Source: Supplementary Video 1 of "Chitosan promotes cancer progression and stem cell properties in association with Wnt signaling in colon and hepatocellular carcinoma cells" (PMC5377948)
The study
The authors grow human colon cancer and hepatocellular carcinoma cell lines on plain chitosan membranes (CS), on chitosan membranes grafted with hyaluronan (CSHA), or on ordinary tissue culture polystyrene as control. They compare cell shape, migration, drug resistance, stem-cell-like properties and signalling.

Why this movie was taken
It belongs to the basic description of how unmodified cells look and behave after seeding on the membranes. It is a single greyscale transmitted-light view, with no fluorescent marker, probably from the real-time cultured cell monitoring system named in the methods. The caption gives only the video number. From the order in the text, the cells are probably the colon cancer line HT29, but the liver cancer line Huh7 is possible; whether the substrate is CS or CSHA is not stated. The file has 429 frames; frame interval, total duration and scale are not given, and no clock or scale bar is visible in the first and last frames.

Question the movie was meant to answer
How do the shape, position and arrangement of the cells change, if at all, during culture on this substrate?

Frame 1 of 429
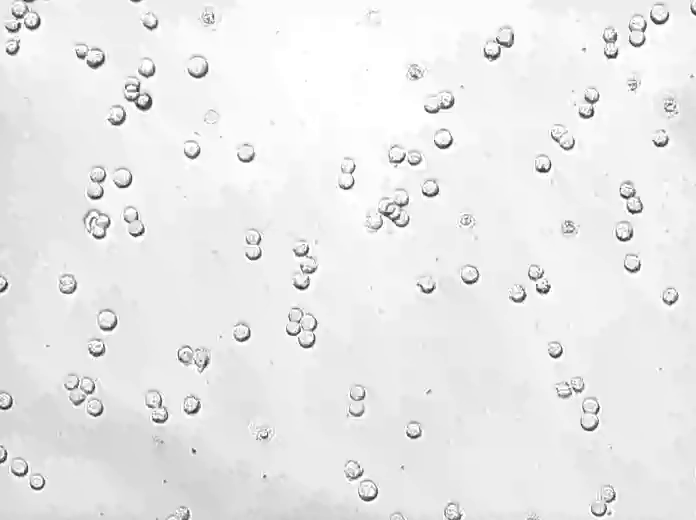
These are human carcinoma cells, probably HT29 colon cancer cells, shortly after being seeded as a suspension onto a chitosan-based membrane. On ordinary culture plastic, such epithelial cells use integrins to grip adsorbed matrix proteins, then push out actin-driven lamellipodia, flatten, and join through E-cadherin into islands. Chitosan is a polysaccharide with no integrin-binding sequence of its own, and its membranes are nearly uncharged while culture plastic is strongly negative; mesenchymal stem cells first spread on it, then retract and gather into mobile spheroids (PMC4046657). If hyaluronan is grafted on, CD44 could offer a second anchor. The movie therefore tests which wins: spreading on the membrane, or cohesion between cells.

At this moment substrate adhesion has not reshaped the cells. Nearly all are smooth-edged spheres, the form that cortical actomyosin tension gives a cell with little traction, and none shows a clear lamella. Many sit alone, while others touch as pairs or groups of three to five. Their outlines remain distinct, so contacts have not compacted; these groups could be incompletely dissociated clumps, chance landings, early adhesions or, for some pairs, recent daughters. A few grainy, ragged bodies scattered among them are probably dying cells or remnants from harvesting. One frame cannot show whether the round cells are attached or merely resting.

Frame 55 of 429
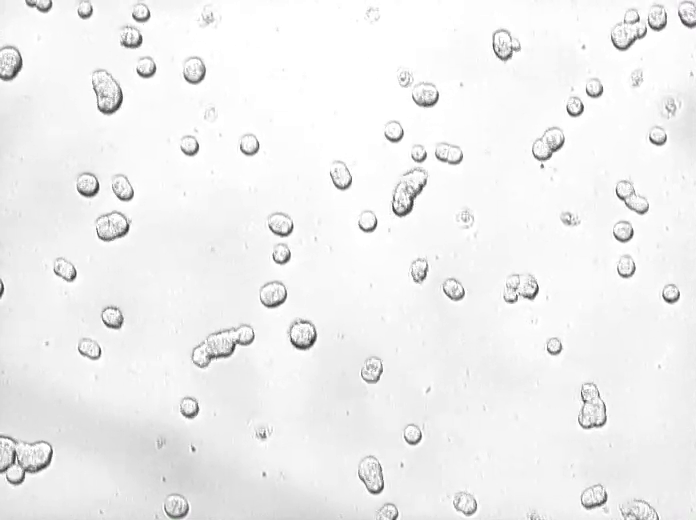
Cohesion between cells is winning over spreading on the membrane. Pairs and small groups first compact: by about frames 10 to 19, many cells with separate outlines have flattened against each other and become smooth-edged ovals, and a group of four later rounds into a near-sphere. Cadherin contacts with actomyosin tension along the free surface would produce this, though neither is labelled. So many of the loose contacts in frame 1 were, or became, truly adhesive.

Compacted groups then travel and join. Two neighbouring doublets merge by frame 46, and groups toward the lower left collect into larger, lobed aggregates. Ragged remnants stay in place meanwhile, arguing against bulk drift and suggesting that live cells move themselves or pull on partners over a weakly gripping surface. Isolated cells mostly remain round, with no clear lamellae.

Some growth is probably division: several large single cells become touching pairs of smaller ones, which compact together again.

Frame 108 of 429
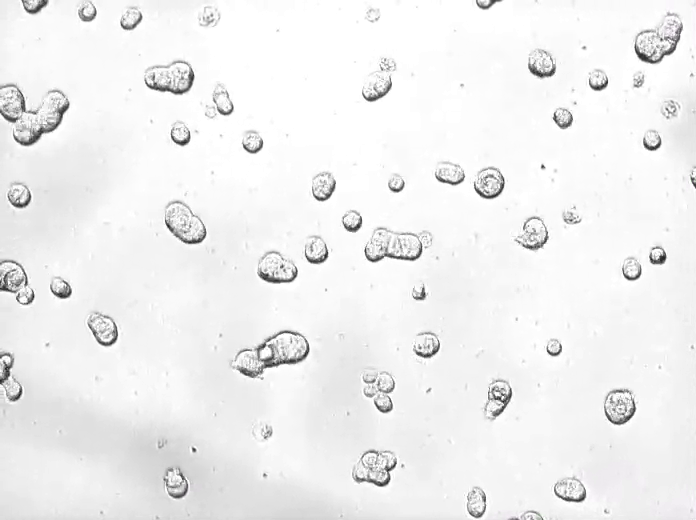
The cells keep building larger aggregates, mainly by collision and capture, and the joined groups remain mobile and deformable. In the upper-left region, an elongated group meets a round cell by about frame 81, incorporates it by frame 99, then joins another aggregate. Nearby, two small groups touch, merge by frame 90 and compact into a smooth oval.

During that merger a thin tail trails from one end, then disappears. It is probably a retraction fibre, implying local grip on the membrane that cell-cell tension can overcome. Two ragged remnants shift with live cells beside them while distant remnants stay put, strengthening the case for cell-generated traction over drift.

Cohesion is reversible: a central aggregate loosens into distinct round cells around frame 73, then recompacts by frame 81. Mitotic rounding or weakened junctions could explain this. A few groups now have frayed edges, but no stable spreading follows, and several lone round cells barely move.

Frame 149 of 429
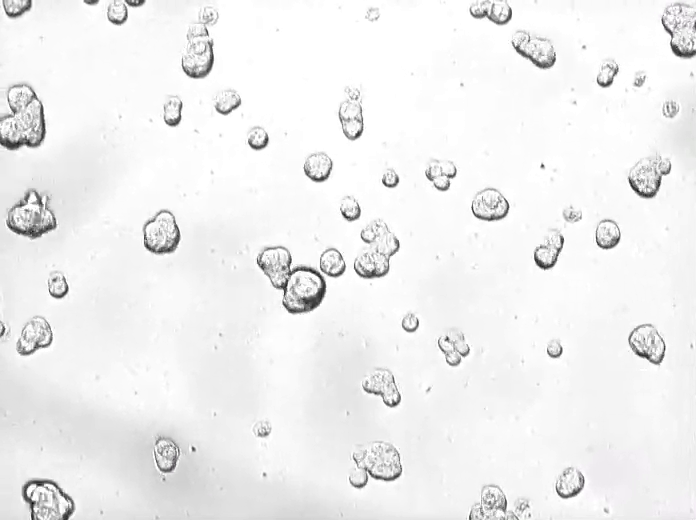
The larger aggregates are becoming compact, three-dimensional bodies while the membrane still fails to hold them flat. The dumbbell-shaped group left of centre closes its gap and draws into a thick, dark-rimmed mass by frame 119. It stretches again by frames 126 to 133, then rounds up against a neighbouring group by frame 149. The heavier rim suggests greater height, probably as junctions and cortical tension minimise exposed surface. An elongated central group swings through roughly a right angle, as expected with few firm anchors.

Fusion continues elsewhere: toward the right, two small cells come together between frames 115 and 122, become irregular, then form one smooth, round body by frame 142. Two others above them meet around frame 122 and compact together.

Compaction also hides cells that later reappear. A round body right of centre, about three times the footprint of a nearby single cell, shows a partition by frame 129, becomes a doublet, then several lobes, with no neighbour arriving. It had formed earlier from a doublet joined by at least one smaller cell, so loosening of a compacted group explains the lobes best, though division could add to them. Some small single cells still scarcely move, so motility varies between cells.

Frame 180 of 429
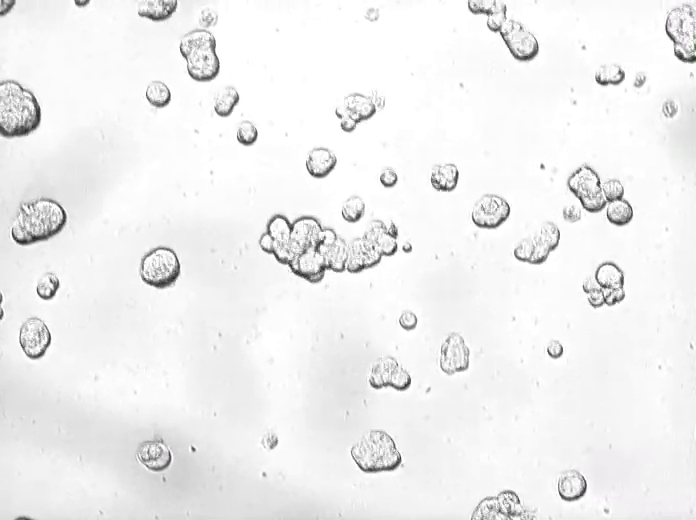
Whole aggregates are now fusing, and their cohesion alternates between compact and loose. Left of centre, the dark-rimmed mass merges with its neighbour and captures a lone cell by frame 159. The heavy rim is gone by frame 154, so the compact shape I described was transient; the mass probably flattened as its cells rearranged. From frame 170 distinct round cells bulge from it, yet it still joins the aggregate to its right by about frame 175, forming one long, lobed chain. Junctions therefore hold the group together while individual cells round up, perhaps through mitosis, local loosening or blebbing.

Elsewhere compaction proceeds: a lobed group at left becomes a lasting near-sphere by frame 154, and a trio right of centre closes into a smooth oval by frame 165. Conversely, a compact group at far right travels inward, then loosens into one large round cell and several smaller ones by frame 180. Division, junction loss or death could explain this. Stable spreading on the membrane is still absent.

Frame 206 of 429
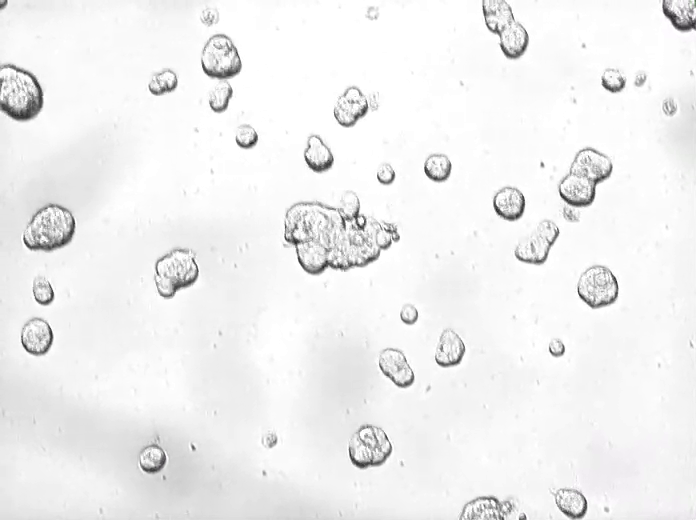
Cohesion recovers after each loosening, so the groups behave like soft, contractile tissue droplets. The central chain, with separate bulging cells across its left half at frame 180, shortens, thickens and smooths along that side by about frames 188 to 193, then makes contact with the small cell above it by frame 206. Re-tightened junctions and cortical tension probably drive this.

The loosened group at far right recompacts into one round body by frame 184 and stays that way, which argues against the death I proposed. Above it, two round cells are drawn into their neighbour, giving a two-lobed body by frame 193. In the lowest central aggregate, a round cell bulges out at frame 189, then is reabsorbed; mitotic rounding is possible.

The left-hand near-sphere I called lasting flattens to an oval, then turns lobed by frame 206. A small round body at upper left splits into distinct round cells between frames 204 and 206 with no arrival. It had been an elongated, two-lobed body before rounding up by frame 180, so this is as likely a compacted pair reopening as a new division. Nothing spreads stably.

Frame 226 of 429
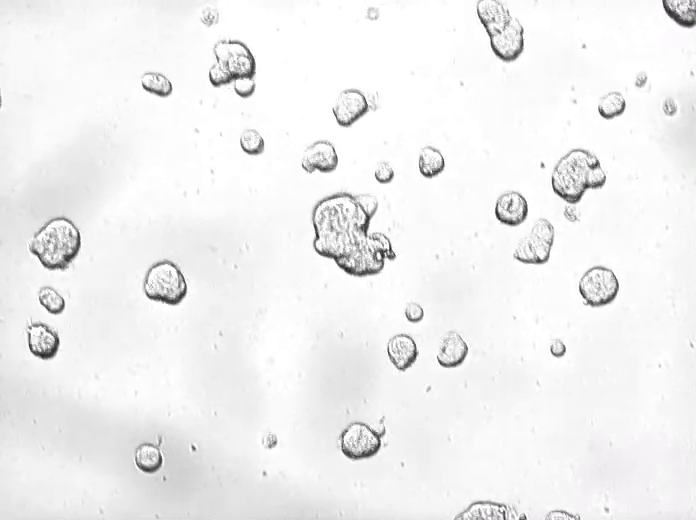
The aggregates are resolving their loose edges, pulling peripheral cells back in and smoothing towards rounder shapes, as tissue under cortical tension with intact junctions would. The group left of centre carries one or two bulging cells until frame 213, absorbs them by frame 216 and then stays nearly round. The upper-left cluster closes over the same period into a smooth oval with a visible midline, as a re-tightening pair would. The two-lobed body at right passes through a loose, knobbly stage at frame 216, then closes into one mass by frame 223, though a notch remains.

Capture continues: the small cells below the upper-left aggregate attach and are partly engulfed, one still round at its edge. The central aggregate smooths on one side while its opposite tip stays ragged, perhaps shedding debris.

Contact is not guaranteed to capture: below centre, a doublet rounds up and nearly touches its neighbour at frame 219, then separates. Thin processes on a lone cell and the lowest central aggregate, probably retraction fibres or filopodia, suggest local grip without spreading.

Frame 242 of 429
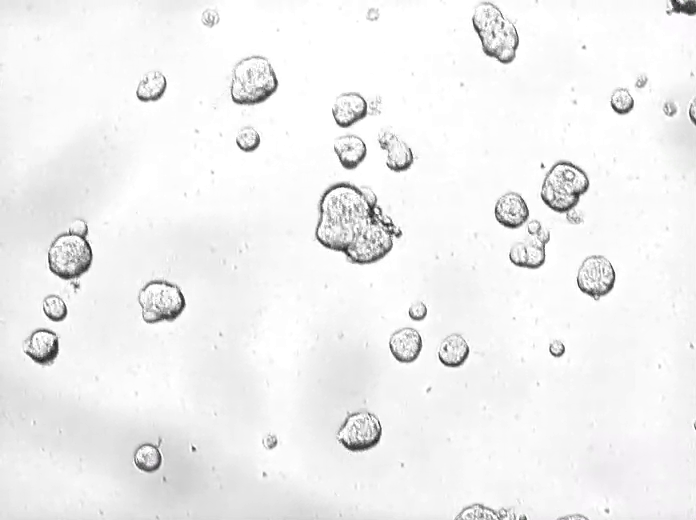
Compaction proceeds in abrupt contractions, separated by looser phases. The upper-left aggregate still shows distinct round cells at frame 237, but by frame 239 they are pulled into one smooth-edged mass, which rounds up further by frame 242. Such speed suggests that the cells were already joined and tightened together, probably through cortical actomyosin. The lobed group at right likewise draws in a bulging cell by about frame 237, and the small doublet at upper right becomes a single round body by frame 234.

The central aggregate thickens and its gap narrows, leaving small dark beads along that side. Their exclusion from the smooth mass supports shedding of blebs or dying-cell fragments. Just above, a small round cell turns knobbly at frame 239, then joins its neighbour by frame 242; blebbing or division could explain the change.

Elsewhere cohesion loosens: the pale group right of centre separates into round cells, and one round cell bulges from the far-left aggregate from frame 234, perhaps mitotic or being extruded. The group left of centre, the earlier near-sphere, stays round to frame 239, then pushes out a bulge of its own by frame 242. Nothing spreads.

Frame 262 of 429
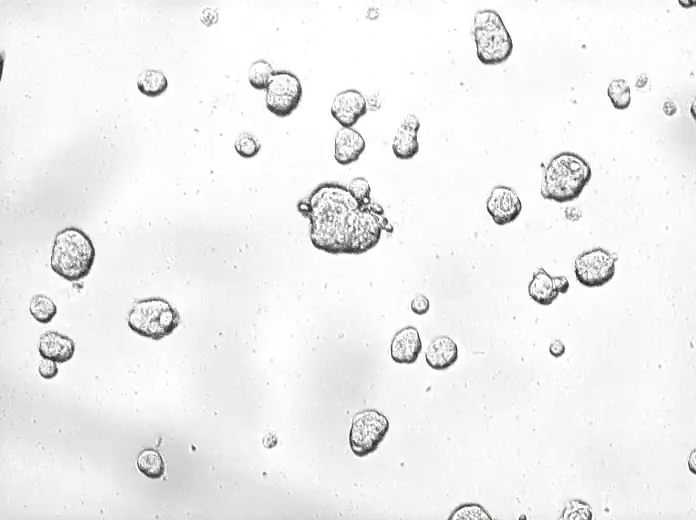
Cortical tension and cohesion keep rounding the aggregates, while single cells repeatedly bulge out and return. The central mass loses its two-lobed outline by about frame 252, as expected when cells rearrange after fusion, but dark beads persist along one side and another appears opposite by frame 259, probably blebs or dying-cell fragments. The notched group at right also closes its cleft.

The cell bulging from the far-left aggregate is reabsorbed by frame 249, which weakens my extrusion idea. In contrast, the upper-left aggregate tightens by frame 249, then carries a distinct round cell at its edge by frame 257 with no neighbour arriving; mitotic rounding or local junction loss could explain this. At lower left, a small group likewise pinches out a round cell by frame 255.

The pale group right of centre cycles fastest: it frays into thin projections, partly rounds, frays again by frame 255, then contracts near its neighbour by frame 262 with a small round body attached. Blebbing, cell death or brief protrusion are possible.

The two small groups above the central mass now touch without merging. No stable spreading appears.

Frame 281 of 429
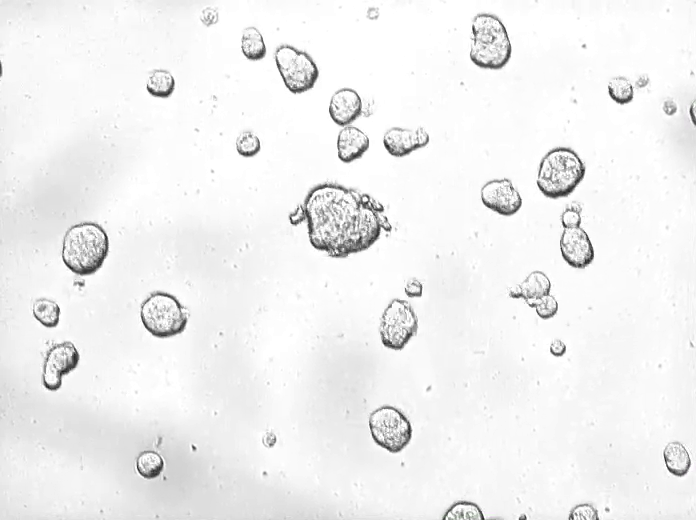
Fusion and separation now occur side by side, so contact strength is regulated or varies between cells. Below centre, two groups that had separated after their near-contact around frame 219 finally join. One becomes ragged and touches the other at frame 275, and by frame 281 they form a single oval. The brief raggedness suggests protrusions or blebs helped make contact before cadherin adhesion and cortical tension pulled the cells together. The lower-left doublet similarly becomes a smooth, comma-shaped body.

The upper-left aggregate does the opposite: the round cell at its edge stretches away, detaches by frame 271 and moves off, so its earlier bulging was not simply reversible. Weakened junctions plus traction on the membrane would explain this.

Elsewhere edges are resolved: the central mass absorbs its round neighbour by about frame 278, though its dark beads remain, and the group left of centre loses its bulge. To the right, a travelling oval group pushes out a round cell or large bleb by frame 278. The pale group beside it keeps blebbing or fragmenting without recompacting, which makes cell death more plausible. Stable spreading is still absent.

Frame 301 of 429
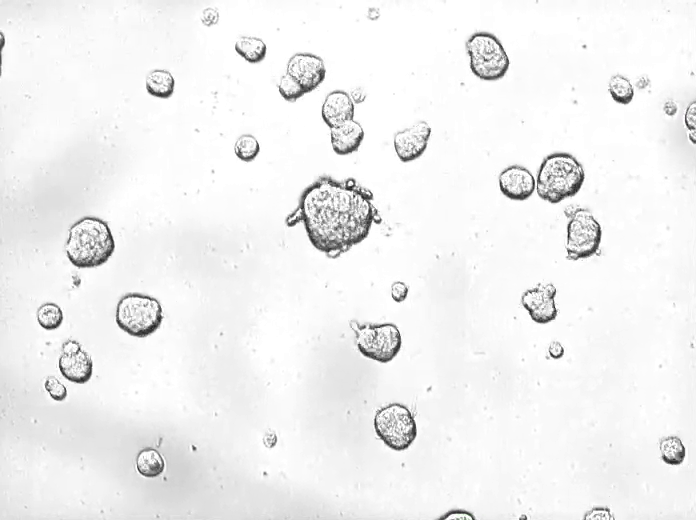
Cohesive groups keep tightening, but their contacts remain reversible. The oval formed below centre draws in its ragged edge and becomes a dark-rimmed near-sphere by frames 294 to 298. By frame 301 it has abruptly lengthened, with a narrow process at one end, so compaction is an active, reversible state, probably set by actomyosin tension. The process could be a brief protrusion or a retraction fibre.

The pale group right of centre separates into several round bodies at frame 291, then gathers into one darker, lobed cluster by frame 301. This recovery weakens my cell-death interpretation; at least some of its cells are still contractile and adhesive.

The two small groups above the central mass broaden their contact into a two-lobed body, whereas the lower-left comma frays and releases a small cluster by frame 298. At right, an oval group rounds up and comes up against its larger neighbour without merging, and the oval below them reabsorbs its bulge by about frame 288. The central mass keeps its beads, and nothing spreads stably.

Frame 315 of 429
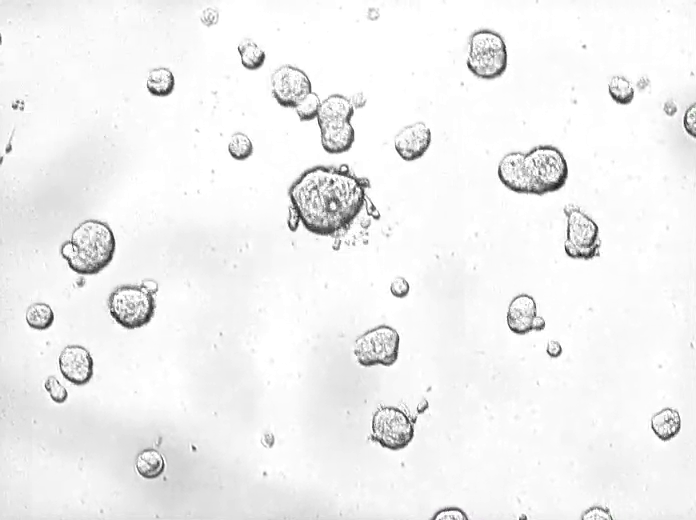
Fusion keeps joining cohesive groups, while several aggregates now shed or push out material at their edges. The two groups at right, which had met without merging, touch by frame 306 and share a smooth outline by frames 310 to 315. Their contact therefore needed time to become adhesive, and cortical tension is probably now closing the cleft. The small lobe of the upper-left aggregate swings round and by frame 315 bridges to the two-lobed body, though adhesion there is unproven.

The central mass stays compact, but bodies at its lower edge break into scattered fragments by frame 313, strengthening the case for blebs or dying cells being excluded. A round, ringed spot appears within it then; a vacuole, small lumen or dying cell could explain it. Both large left-hand aggregates gain a pale, rounded protrusion, perhaps a large bleb or swollen cell, and the lowest central aggregate releases a small piece.

Below centre, the narrow process is lost by about frame 302, and the ragged tip that replaces it is drawn in by about frame 310, so both were transient. Nothing spreads stably.

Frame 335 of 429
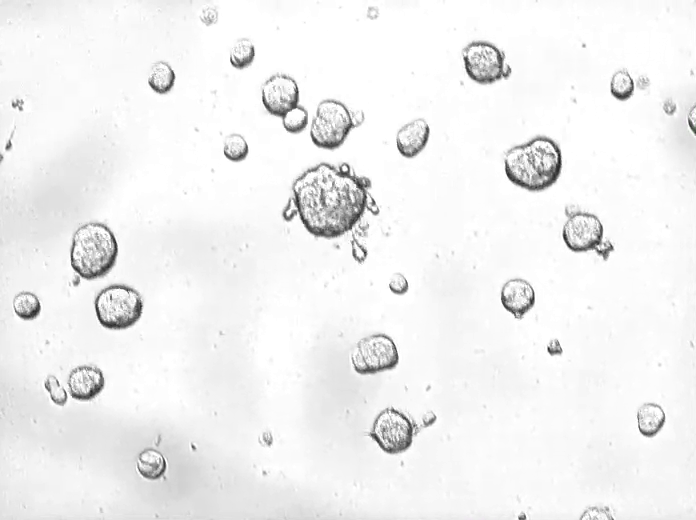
The aggregates mostly finish joining and smooth their surfaces, as cells under cortical tension and held by strong junctions would. The two-lobed body above the central mass closes its cleft into an oval by about frames 332 to 335, and the fused pair at right shortens and thickens, keeping a shallow notch. Both large left-hand aggregates resorb their pale protrusions, the lower by about frame 325 and the upper by frame 332, so these were probably reversible blebs or bulging cells still joined to the group.

The small lobe that seemed to bridge two aggregates swings away by frame 328 while staying attached to its parent, so no stable adhesion had formed on the other side. The central mass loses its ringed spot after frame 319, but clear round pockets open at one edge from frame 320 and two ringed spots lie inside it by 331, faint again by 335. Such short lives argue against one lasting lumen and fit vacuoles, blebs or rounded cells. At its opposite edge a clear body emerges by frame 324 and then hangs on a thin stalk, probably a bleb or cell being shed.

Near the right, a lone round cell darkens and shrinks by frame 318, then becomes a ragged clump that does not recover, consistent with apoptosis. Above it, the pale group rounds up with a small lobe attached. Nothing spreads.

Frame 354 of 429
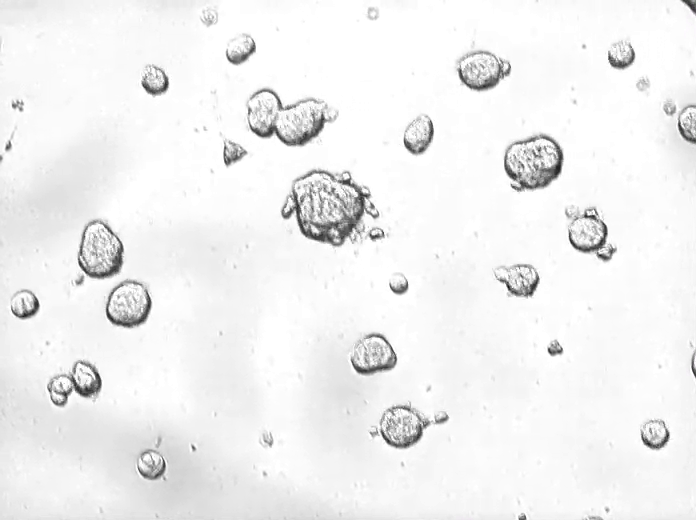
Contact between whole aggregates now becomes adhesive, while some cells fail. The small lobe of the upper-left aggregate swings back and bridges to its neighbour by about frame 338, breaks into knobbly pieces by frame 345, and the two large bodies then meet directly and share a broadening contact by frame 354. Earlier I saw no stable adhesion here; the lobe has now probably acted as a tether, drawn in or fragmented as the aggregates closed. At lower left, a group stretches toward the small cluster beside it and touches it by frame 348, without compacting.

A lone cell left of the central mass darkens from about frame 338 and by frame 343 is drawn into a three-cornered shape with a thin thread at one corner. It then stays fixed, so it is probably a second dying cell held at a few anchor points, although brief local spreading could start the same way. The round body right of centre also blebs and turns ragged, but partly smooths by frame 354, so death is uncertain.

The lower left-hand aggregate pushes out a round bulge at frame 341 and resorbs it by 345, whereas the central mass grows knobbly along its lower edge. Nothing spreads stably.

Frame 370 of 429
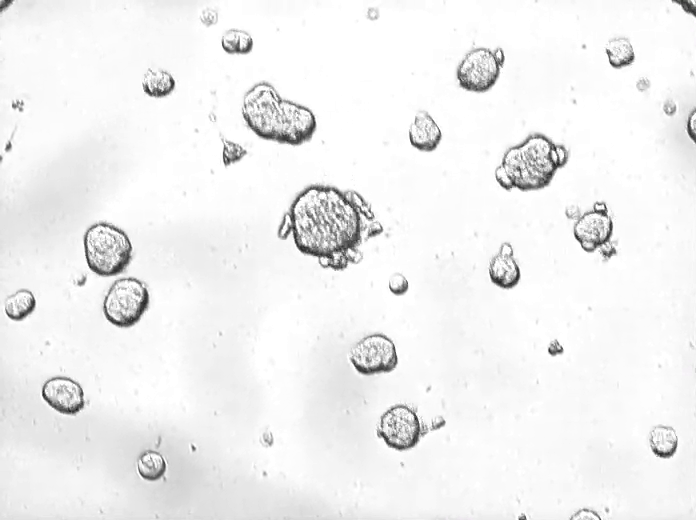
Cohesion now completes two fusions, and junction growth plus cortical tension probably drives both. The two large upper-left bodies turn their narrow contact into a continuous outline by frame 359, and by frame 370 form one smooth, elongated mass with a shallow notch; full rounding is slower, as expected when cells must rearrange. At lower left, the touching cluster and group merge by about frame 362, become briefly lobed at 367, then tighten into an oval.

The central mass rounds into a smooth, dark-rimmed near-sphere while small bodies remain outside it, some collecting along its lower edge. This supports sorting of blebs or poorly adhesive, perhaps dying cells from the cohesive core. Conversely, the fused group at right, compact until about frame 362, pushes out round cells or large blebs at both ends.

The pale group's attached lobe swings from its side to its top, showing weak anchorage. A small body at upper left gains a partition by frame 362, from division or loosening. Nothing spreads stably.

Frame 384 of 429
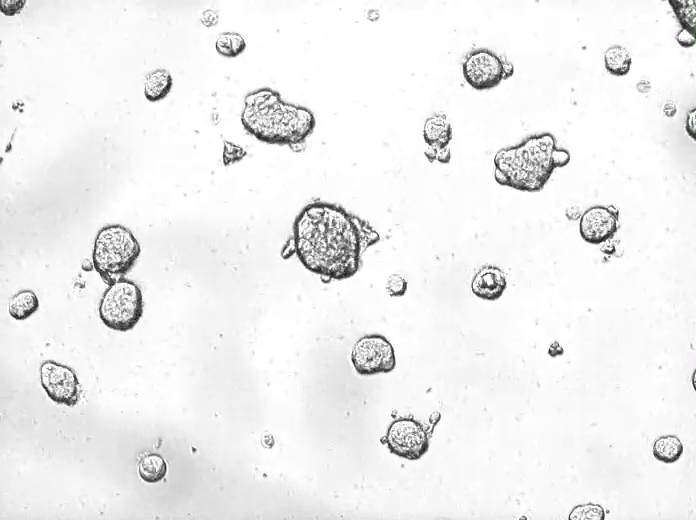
Adhesion is recovering material that had seemed excluded. The central mass gathers most of the small bodies along its lower edge into a lobe by frames 375 to 377, then smooths that lobe into its outline by about frame 382. At least some were therefore still joined to live cells, either as adhesive cells or as blebs now withdrawn, which weakens my sorting interpretation; one small body below and those on its flanks stay outside and may still be dying. The pale group's lobe likewise swings round by frame 382, and by frame 384 the group is one round body with a ringed centre. The lobe has probably been drawn in or lies on top; engulfment is possible.

Other cells lose their smooth surfaces. The small group above and right of the central mass pushes out a lobe at frame 379, which breaks into pieces by frame 384, while a lone cell abruptly turns knobbly. Blebbing or apoptosis could explain both.

Between the two left-hand aggregates, small bodies now bridge the gap, perhaps as a tether. The right-hand group keeps its end bulges, and nothing spreads.

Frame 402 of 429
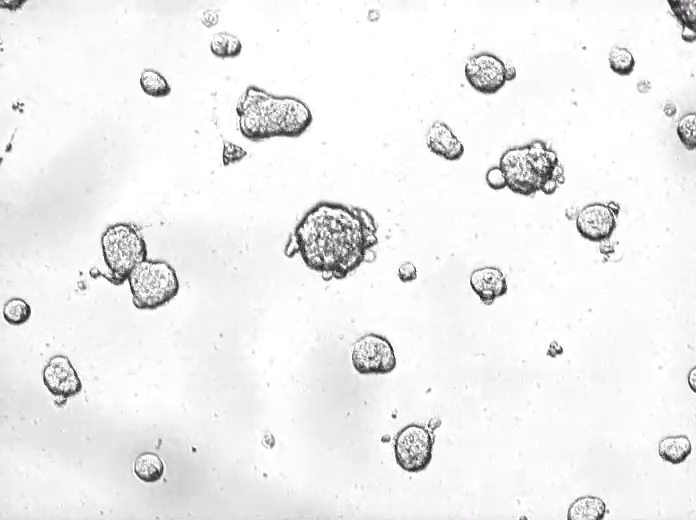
Cohesion draws the two large left-hand aggregates into direct contact. The small bodies between them bunch to one side by frame 390, then the lower aggregate swings around its partner by frame 393. This pivoting suggests weak anchorage to the membrane. A sharp cleft remains at frame 402, so adhesion has begun without the slower cell rearrangement of full fusion.

The small group above and right of the central mass gathers its pieces into an oval by about frame 390, which argues against the apoptosis I suggested: those cells were still contractile and adhesive. The pale group's ringed centre disappears as a small lobe reappears at its lower edge by frame 402, making engulfment less likely than a lobe lying on top.

The right-hand group contracts into a darker, knobbly mass, while clear round bodies persist at its edges, probably large blebs or swollen cells. Near the central mass, the lone knobbly cell opens into two similar round lobes at frames 390 to 392, then closes into one round body by frame 402. It is no smaller than before, so division followed by re-adhesion of the daughters, or strong blebbing, fits better than death. Nothing spreads.

